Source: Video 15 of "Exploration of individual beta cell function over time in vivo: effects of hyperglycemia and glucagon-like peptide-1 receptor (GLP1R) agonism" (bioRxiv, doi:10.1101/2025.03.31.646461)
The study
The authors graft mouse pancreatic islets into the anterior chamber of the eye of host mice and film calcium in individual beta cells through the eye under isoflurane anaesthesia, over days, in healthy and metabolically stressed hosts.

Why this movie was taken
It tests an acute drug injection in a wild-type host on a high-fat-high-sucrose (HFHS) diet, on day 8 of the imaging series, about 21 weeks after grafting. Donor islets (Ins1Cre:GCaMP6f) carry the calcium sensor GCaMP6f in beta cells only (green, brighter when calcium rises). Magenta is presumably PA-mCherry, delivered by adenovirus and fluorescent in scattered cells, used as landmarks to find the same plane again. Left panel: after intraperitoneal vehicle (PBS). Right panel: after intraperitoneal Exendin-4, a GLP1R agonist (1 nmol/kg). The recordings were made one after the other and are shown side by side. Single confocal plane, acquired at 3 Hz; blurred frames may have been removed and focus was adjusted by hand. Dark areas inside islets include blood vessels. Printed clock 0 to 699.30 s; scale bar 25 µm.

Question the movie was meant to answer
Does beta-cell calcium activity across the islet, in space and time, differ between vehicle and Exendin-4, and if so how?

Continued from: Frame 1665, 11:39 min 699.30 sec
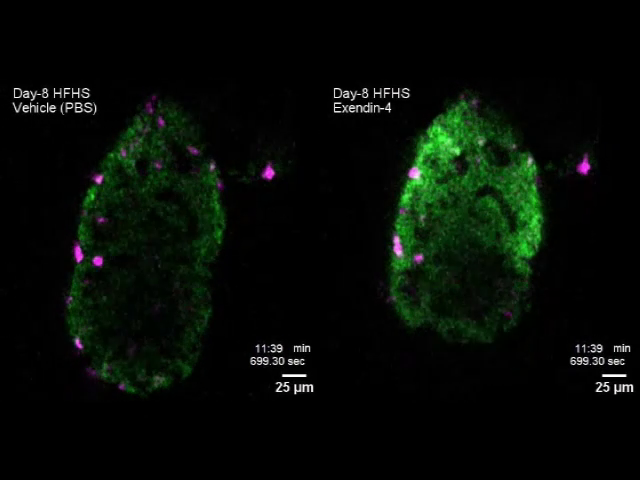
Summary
In beta cells, glucose metabolism closes KATP channels, voltage-gated calcium channels open, and gap junctions pass depolarisation to neighbours. GLP1R-driven cAMP is known to strengthen this process.

Both recordings began quiet, the vehicle islet about twice as bright. Under Exendin-4, cells fired in groups from about 60 s, then held long regional elevations until about 270 s. The lower half dropped at about 230 s while the upper half stayed active. After a near-islet-wide rise at 285 to 295 s, most cells were quiet until about 440 s, except for one lower flank, which fired alone at about 332 to 344, 379 to 387 and 400 to 416 s. Regions then cycled on different schedules, recruited most of the islet from the pole upward between 551 and 583 s, and pulsed nearly together at about 605 to 625 and 640 to 665 s. The last shared elevation began at about 680 s, and the lower half was probably leaving it by 697.5 s.

Vehicle cells stayed quiet until about 183 s. The rim beside the tip then pulsed for a few seconds at a time, mostly every 16 to 22 s until 355 s and less regularly afterwards, and the opposite upper rim joined from about 267 s. Some pulses ran along the rim; none clearly spread inward. Repeated apparent pinching and splitting were motion.

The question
Yes, activity differs in this islet. Under Exendin-4, calcium elevations are stronger, longer and wider; under vehicle, they are brief, recurring and confined to the rim. By one fixed threshold, Exendin-4 activity reached about 60 to 90% of the imaged islet in its widest episodes, whereas vehicle activity never exceeded about 14%. Exendin-4 activity is not steadily synchronous: regional firing alternates with near-islet-wide episodes. The frames at 237–238 s show half the islet active, those at 620 and 650 s near-islet-wide pulses, and those at 694–695 s the fairest comparison, with well-matched landmarks. The drug period does not simply add pulses; the late Exendin-4 pulses start about 35 to 40 s apart, slower than the vehicle rim.

The movie answers partly. The contrast is clear, but its cause is not: this is one islet recorded sequentially, with focus shifts and possible drift in glucose or anaesthesia. The same paper's undrugged recordings of what looks like the same islet weaken a simple drug reading. On day 0 it held a long elevation over most of the plane for about 110 s, and on day 7 it fired large rim pulses. Coupling was not measured.

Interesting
First, under Exendin-4 the upper half is active above a quieter lower half at 238 s, at 294 s and again at 699 s, with a similar border. In the undrugged day-0 recording, repeated pulses fill the upper half and stop at a similar level. This could be a stable functional territory, independent of the drug, set by weaker coupling or differing excitability. Confidence is moderate to good, because planes vary and the border is sometimes crossed. Volumetric imaging with photobleaching recovery of a gap-junction-permeant dye could test it.

Second, the lower flank opposite the paired landmarks fires alone several times between about 313 and 416 s and is then active in the wider recovery from 438 s. It may be an excitable, early-recovering group, but the tip led at about 60 s and 285 s, and the pole at 551 s, so confidence as fixed leaders is low. Repeated recordings and targeted optogenetic silencing could test it.

Third, the vehicle rim is a local oscillator with a period of roughly 16 to 22 s. The same rims pulsed roughly every 14 to 17 s on day 7 without drug, but much more strongly. The oscillator seems to persist while its strength and reach vary from day to day, and Exendin-4 may act on that reach. Confidence is good for the repetition and low for the drug effect. Motion-corrected single-cell traces, and local stimulation with and without Exendin-4 in alternating order, could test this.

